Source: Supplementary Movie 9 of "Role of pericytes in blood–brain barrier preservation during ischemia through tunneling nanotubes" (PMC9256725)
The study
The authors grow human brain endothelial cells, pericytes and astrocytes together in culture and ask whether, and how, these cells exchange material, both in normal conditions and after stress.

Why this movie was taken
It belongs to the untreated endothelial cell-astrocyte experiments. Before mixing, the mitochondria of endothelial cells (hCMEC/D3) were stained with MitoTracker Deep Red, a dye that depends on mitochondrial membrane potential (red). The plasma membrane of normal human astrocytes was stained separately with CellMask Orange (shown blue); over hours this dye is also taken into intracellular vesicles. The cells were then co-cultured and filmed live on an inverted fluorescence microscope. Single panel; the grey background looks like transmitted light, but this is not stated. The exact time after seeding is not given; it is probably between a few hours and 48 h. The printed clock runs from 0 to about 19 min 53 s, with frames about 8 s apart on average. Scale bar 25 µm.

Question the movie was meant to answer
Do mitochondria labelled in the endothelial cells change position relative to the astrocytes, and if so where, in which direction and how fast?

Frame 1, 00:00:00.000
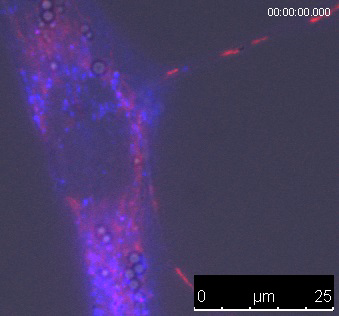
The large cell is probably an astrocyte: CellMask, loaded before mixing, fills many vesicles crowded around an organelle-poor, probably nuclear region and packed into its lower arm, as expected once plasma membrane dye has been endocytosed. Round, refractile bodies among them may be lipid droplets or vacuoles. Mitochondria supply ATP and buffer calcium, and motors normally carry them along microtubules. In other systems they also pass between cells through tunnelling nanotubes, thin membrane bridges usually containing actin and sometimes microtubules. The experiment asks whether endothelial mitochondria make such a journey here.

At time zero, a slender process at least 35 µm long meets the astrocyte at a CellMask-rich shoulder. Four bright MitoTracker-positive rods, the fully visible ones about 2-4 µm long, lie in single file along it, aligned with its axis as mitochondria confined in a narrow tube would be. A CellMask vesicle sits beside the nearest one, and faint CellMask also outlines the process through the mitochondrion-free stretch and farther out. The process may therefore be the astrocyte's own, a fused bridge, or an endothelial process that has picked up the dye. Another rod lies outside the lower cell body.

MitoTracker signal already runs dimly through the astrocyte, especially along the nuclear flank. That could mean earlier transfer, an overlying endothelial cell, or leaked dye staining its own mitochondria: in astrocyte-neuron cultures MitoTracker dyes, including Deep Red, moved without the mitochondria (PMC13030966). The process's far end is out of view, and one frame cannot reveal direction or membrane continuity.

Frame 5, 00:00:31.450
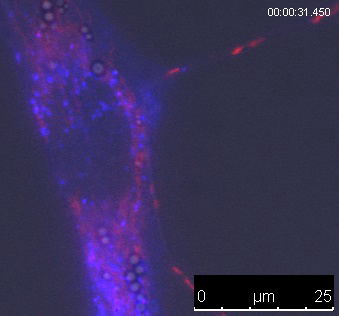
The mitochondria in the slender process are adjusting their positions locally, and none has yet crossed into the astrocyte. The second rod from the astrocyte draws in its near end by about 2 µm and becomes shorter and thicker, while its centre shifts about 1 µm away from the astrocyte, mostly in the first 24 s. Its outer neighbour slips roughly 0.5 µm the other way, so the gap between them narrows by more than half. A net speed near 0.03-0.04 µm/s is well below typical motor-driven runs in other cells, so this is probably short-range pulling, or shape change of a tethered organelle. Fusion is not shown. The rod nearest the astrocyte and its CellMask vesicle barely move, as if anchored.

The mitochondrion beside the lower cell body now appears pinched in two, which could be constriction or part of it leaving focus. Meanwhile the astrocyte's CellMask vesicles reshuffle around the nuclear region, probably through ordinary endosomal traffic, showing that intracellular transport is active.

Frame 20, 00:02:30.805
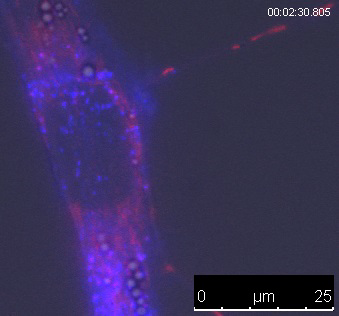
Over these two minutes the mitochondria in the slender process exchange material, lengthen and shift mainly away from the astrocyte, and none is delivered. Between 0:31 and 0:39 the second rod abruptly loses about half of its MitoTracker signal while its outer neighbour gains a similar amount at its facing end. Their combined signal stays the same, so a piece of one most likely divided off and joined or butted against the other; true fusion would need higher resolution. That neighbour then roughly doubles to about 6 µm and its bright end evens out, as mixing of contents would produce. Its far end advances roughly 3.5 µm outward at about 0.03 µm/s, which fits slow motor pulling on a partly anchored mitochondrion.

The nearest rod shifts about 1 µm toward the astrocyte after 1:51, but the cell's shoulder recedes similarly, so retraction probably drags it along. Its CellMask vesicle moves independently, drifting out slightly before running about 3 µm inward to lie beside the rod, so the process carries cargo inward too.

Below, the apparent pinch has become separation: the outer piece leaves view by about 1:11, while the inner one remains and dims, perhaps by defocus. CellMask vesicles spread across the nuclear region, probably above or below the nucleus.

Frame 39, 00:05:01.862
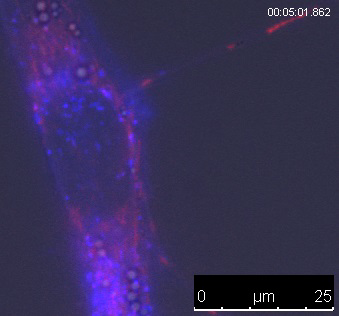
The mitochondrion nearest the astrocyte has broken from its nearly stationary phase and is being carried inward to the base of the process. It hardly moves until about 3:18, then covers roughly 4 µm by 5:01, averaging 0.04 µm/s and reaching about 0.08 µm/s between 4:22 and 4:46. The cell and the second rod each shift only about 1 µm, so retraction cannot explain most of this. Release from a tether followed by slow motor-driven transport is likely, though an actin-based pull remains possible. Its CellMask vesicle slides past it and lies slightly ahead by 3:10, then is overtaken and left about 3 µm behind, so separate cargoes can pass one another here. Entry into the cell body is not shown.

Farther out, the third rod divides by 3:42 and its outer half joins or overlaps a brighter mitochondrion arriving from the far end. That bright material then moves inward: the peak of signal shifts about 3-4 µm between 4:22 and 5:01, as the inner remnant and the newcomer align into one profile. Overlap or fusion would both fit.

A second, much brighter CellMask particle uses the same stretch. It runs about 4 µm inward from 3:10 at 0.2-0.3 µm/s, reverses by 3:34, and then darts about 5-6 µm outward within 8 s. Staying on the process axis throughout, it behaves like an endosome switching between fast opposing motors, probably on microtubules, although a drifting external particle is not fully excluded.

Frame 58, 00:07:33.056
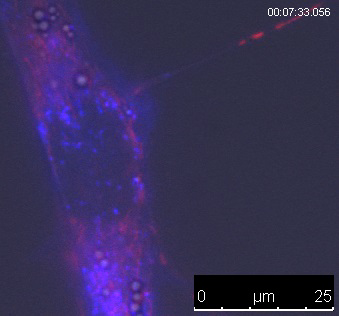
The mitochondrion nearest the astrocyte reaches the cell's shoulder after pausing at the base of the process, while a second one starts inward behind it. The lead rod mostly just follows the shifting cell until 6:45, then creeps about 1 µm closer relative to it and dims sharply. Because the outer rods stay bright, whole-field bleaching is unlikely; entry into thicker, out-of-focus cytoplasm is probable, though depolarisation could also cause this. Uptake is not proven. Its CellMask vesicle lags farther behind.

Farther out, the long profile first shifts outward, then reverses after 5:49. Its inner end extends toward the astrocyte and, by 7:09, appears as a separate short, bright rod. That end covers roughly 4.5 µm by 7:33, about 0.045 µm/s. Fission is possible, but separation of overlapping mitochondria fits the earlier joining equally well. The rod ahead instead drifts about 2 µm outward until 6:45, then stops, so the two now nearly meet. Reversals suggest bidirectional motors and local tethers, not bulk flow.

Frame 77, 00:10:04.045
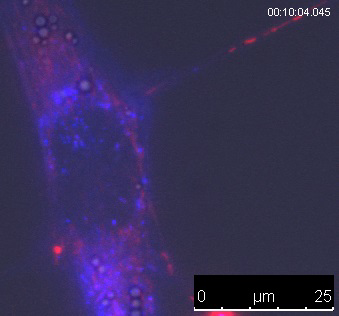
The leading mitochondrion fails to enter the astrocyte and moves back out with the shoulder, while the next pair keeps approaching. From its innermost point near 7:33 it travels about 3 µm outward by 10:04, half of that between 8:44 and 9:40 at nearly 0.03 µm/s. The astrocyte's nearby droplets hardly move outward, but CellMask-labelled membrane at the shoulder spreads some 2 µm along the base of the process. The rod therefore gains only about 1 µm on the cell edge, and spreading membrane may carry or pull it. It looks somewhat sharper around 9:32 but stays dim, so defocus is likely and depolarisation is not yet excluded. Arrival at the shoulder was not shown to be uptake. The CellMask vesicle travels outward too, about 5 µm, mostly between 8:20 and 9:16, showing that astrocyte-labelled membrane can move against the inward mitochondria.

Farther out, the short rod and its brighter partner reverse after a small outward slip and advance about 1-3 µm inward, their gap widening. The long profile now resolves into several beads and rods, through stretching, fission or separation of neighbours. Opposing motors with local tethers still fit best.

Beside the lower astrocyte, a diffuse MitoTracker patch becomes a compact bright body by 10:04. It could be rounded mitochondria or a vesicle coming into focus; its route was not seen.

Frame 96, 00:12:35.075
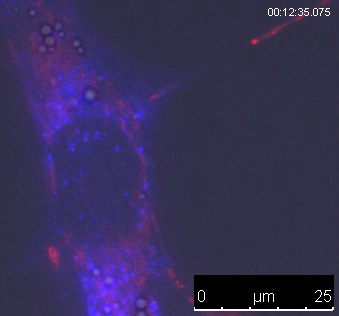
The inward approach of the outer mitochondria collapses, while astrocyte-labelled membrane runs the other way. The short leading rod of the approaching pair closes up with its brighter partner by 10:51. Their shared inner end then retreats about 4 µm from its starting point, fastest at roughly 0.07 µm/s after 11:47, and draws into a compact bright tip against the organelles behind. Outward motor pulling with shape change is likely; fusion or overlap cannot be told apart.

The CellMask vesicle lingers until just before 11:00, then travels about 8-9 µm inward by 12:19, near 0.1 µm/s on average and about 0.25 µm/s in its fastest 8 s. It crosses the mitochondrion-free stretch between the outer organelles and the lead rod, runs alongside that rod, and backs off about 1 µm to settle against its outer end. This faster run fits motor-driven endosomal transport and again argues against bulk flow. The lead rod mainly follows the shifting shoulder, so no delivery is shown.

Beside the lower astrocyte, the compact MitoTracker body becomes lobed and then extends to about 4 µm, which makes a curled or clustered set of mitochondria likelier than a simple round vesicle.

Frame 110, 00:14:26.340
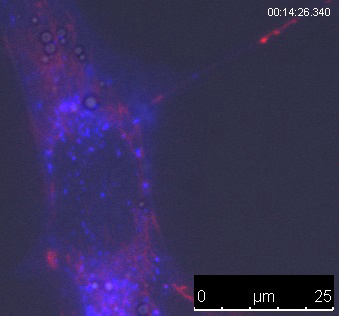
The astrocyte-labelled vesicle in the process reverses again, while the mitochondria make no progress toward the astrocyte. Having rested against the lead rod, the CellMask vesicle leaves it and travels about 7 µm outward. It creeps, pauses near 13:00, moves on after 13:15, jumps about 2.6 µm in 8 s just before 14:02 (0.3 µm/s) and halts by 14:10, having retraced most of the stretch it crossed inward earlier. Short fast bursts between pauses in both directions suggest one endosome switching between opposing motors, though actin-based pulling is not excluded.

The lead rod stays just outside the shoulder and slips slightly outward relative to the cell, which itself shifts about 1.3 µm. The outer mitochondria's bright tip parts from the organelle behind by 13:22, then closes the gap by moving about 2 µm outward before 13:46. Their outer end also separates from more distant mitochondria, leaving an isolated beaded string about 7 µm long; fission or parting neighbours would both explain this.

Below, the astrocyte's CellMask-labelled flank has widened until its edge reaches the MitoTracker rods outside it, and two of these rods close up into a branched cluster. Whether this lies in, on or under the astrocyte is unresolved.

Inside the astrocyte, CellMask vesicles gather at the upper nuclear margin, perhaps through dynein-driven endosome clustering, although focus may contribute.

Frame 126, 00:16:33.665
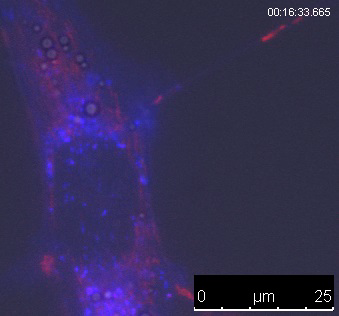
The outer mitochondria send a faint, thin extension toward the astrocyte and then withdraw it, so again nothing is delivered. By 14:50 the MitoTracker-positive extension reaches about 5 µm inward from the bright tip, which itself hardly moves. It persists to 15:14, is mostly withdrawn by 15:30 and gone by 15:53, implying outgrowth and retraction both near 0.2 µm/s. In other cells, kinesin KIF5B rapidly extends and retracts thin tubules from mitochondria (PMC7478960), a likely explanation here. Around 15:14 the extension is brighter at its far end with a dim neck, so a separate, dimmer mitochondrion shuttling past is also possible. The beaded string then smooths into a rod about 5 µm long with a shorter piece beyond it; fission or separating neighbours could explain the gap.

The CellMask vesicle changes direction repeatedly. It runs about 2.5 µm inward between 14:58 and 15:14, up to about 0.27 µm/s, drifts about 2 µm outward by 15:38, then returns inward by 15:53 and stops short of the lead rod. That rod stays parked outside the shoulder but is clearly brighter than at 7:33, which makes lasting depolarisation an unlikely cause of its earlier dimming.

Inside the astrocyte, vesicles pack more tightly against the upper nuclear margin, and droplets shift about 1 µm the same way, so part of this is probably wider cytoplasmic movement.

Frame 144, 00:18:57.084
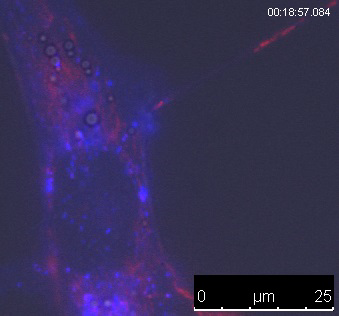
The outer mitochondria resume their inward approach, but the lead rod remains parked outside the astrocyte's shoulder. Their bright inner tip first slips about 1.5 µm outward by 17:21, then returns roughly 4 µm inward, fastest after 18:09, for a mean near 0.04 µm/s. Cell and process shift 1-2 µm the same way, so only part of this is probably transport along the process. The once-gapped organelles end as a nearly continuous profile about 9 µm long; stretching, fusion or overlap would all fit. The CellMask vesicle moves inward about 2 µm, docks against the lead rod by 17:21 and stays there, perhaps at a shared obstacle.

A thin MitoTracker-positive thread becomes clear along the astrocyte's lower flank, running about 6 µm from the bright rod there. It may be an extending mitochondrial tubule, or one entering focus; whether it lies inside the astrocyte is unresolved.

CellMask vesicles thin out at the upper nuclear margin while a compact cluster forms beside the nucleus, so the earlier gathering was reversible, although focus may contribute.

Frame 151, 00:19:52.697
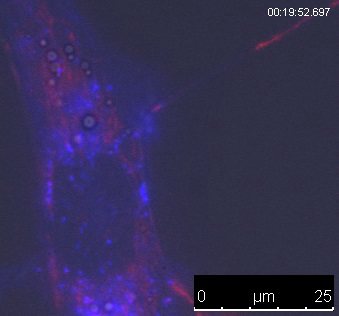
The movie ends with the endothelial-labelled mitochondria still outside the astrocyte's body. The lead rod creeps only about 0.8 µm toward the shoulder, little more than the droplets shift, so the moving cell probably carries it along. It dims, but defocus at the shoulder has done this before, so this is not evidence of uptake. Farther out, the inner tip advances about 0.7 µm by 19:05, then slips back about 1 µm, while the profile reaches roughly 10-11 µm through stretching, fusion or overlap.

The CellMask vesicle is not permanently docked: it leaves the lead rod by 19:20, moves about 1.5 µm outward and returns by the end. Reversible tethering with opposing motors remains likely. The lower-flank thread fades while its parent rod thickens, fitting tubule retraction or focus change. Vesicles gather again at the upper nuclear margin.

Over 20 minutes, slow bidirectional transport with one mitochondrion reaching the shoulder is demonstrated; delivery and membrane continuity between the cells are not.

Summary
A slender process, containing strongly MitoTracker-labelled mitochondria and a CellMask vesicle and faintly outlined by CellMask, meets a probable astrocyte at a CellMask-rich shoulder. Mitochondria and vesicles move independently, pass one another and reverse, which fits opposing motors with intermittent tethers better than bulk flow.

The lead mitochondrion stays nearly still until about 3:18, then travels roughly 4 µm inward by 5:01. It reaches the shoulder and dims by 7:33, then moves back out by 10:04, largely as the shoulder's membrane spreads outward. It regains brightness only gradually, clearly by 14:42, so the dimming was probably defocus. Thereafter it mostly follows the shifting cell and remains parked outside.

The outer mitochondria divide or separate, rejoin or overlap, and reverse. One rod passes about half its signal to its neighbour between 0:31 and 0:39. Bright material then arrives from the far end after about 3:40. Later traffic runs inward from 5:49 to about 10:04, outward by 12:35, then inward again from 17:21 to 18:57, ending as a profile about 10 µm long. The CellMask vesicle shuttles within about 8-9 µm of its resting place at the lead rod, pausing between bursts of 0.25-0.3 µm/s. A second, brighter CellMask particle runs along the outer process at 3:10-3:42 and leaves outward at about 0.7 µm/s. The astrocyte's own vesicles and nuclear region also move throughout.

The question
The movie answers partly. Strongly labelled mitochondria, presumably endothelial, do change position relative to the astrocyte. The clearest approach lies between 3:18 and 5:01, averaging 0.04 µm/s and peaking near 0.08 µm/s. The 7:33 frame shows arrival at the shoulder, 10:04 the retreat, and 16:33 and 19:52 the lead mitochondrion still outside. Direction is bidirectional: outer mitochondria make excursions of several micrometres, mostly at 0.03-0.08 µm/s.

Delivery is not shown, and the dim MitoTracker signal inside the astrocyte does not rise; it falls by about a third. The process's far end, its owner and membrane continuity are unresolved. Its CellMask outline means it could belong to the astrocyte, in which case the bright rods crossed before filming. Dim MitoTracker inside the astrocyte at time zero could reflect earlier transfer, overlap with another cell, or leaked dye, since MitoTracker Deep Red can pass between cells without mitochondria (PMC13030966).

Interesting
1. The astrocyte's contents shift unequally along the cell: droplets above the nucleus by about 9 µm, lower-arm droplets by about 14 µm, and the process attachment by only about 5 µm (0:00 versus 19:52). The MitoTracker-poor nuclear region also lengthens by a few micrometres. This could be nuclear translocation with stretching during migration, with the process contact acting as an anchor. The gradient is clear and argues against simple stage drift; its cause is uncertain. A nuclear dye, substrate markers and myosin or dynein inhibition would test it.

2. The lead mitochondrion and CellMask vesicle repeatedly stop at the shoulder. The process base may be a physical or cytoskeletal gate; confidence is low, from one process. Correlative electron microscopy with live actin and microtubule labels could show whether the membrane is open, who owns the process and which tracks cross it.

3. A thin MitoTracker-positive extension, about 5 µm long, appears by 14:50 and is gone by 15:53. It may be a motor-pulled mitochondrial tubule; confidence is moderate, because a passing dim mitochondrion would look similar. Faster super-resolution imaging of a matrix-targeted photoactivatable protein, expressed only in endothelial cells, would distinguish these and exclude dye leakage.

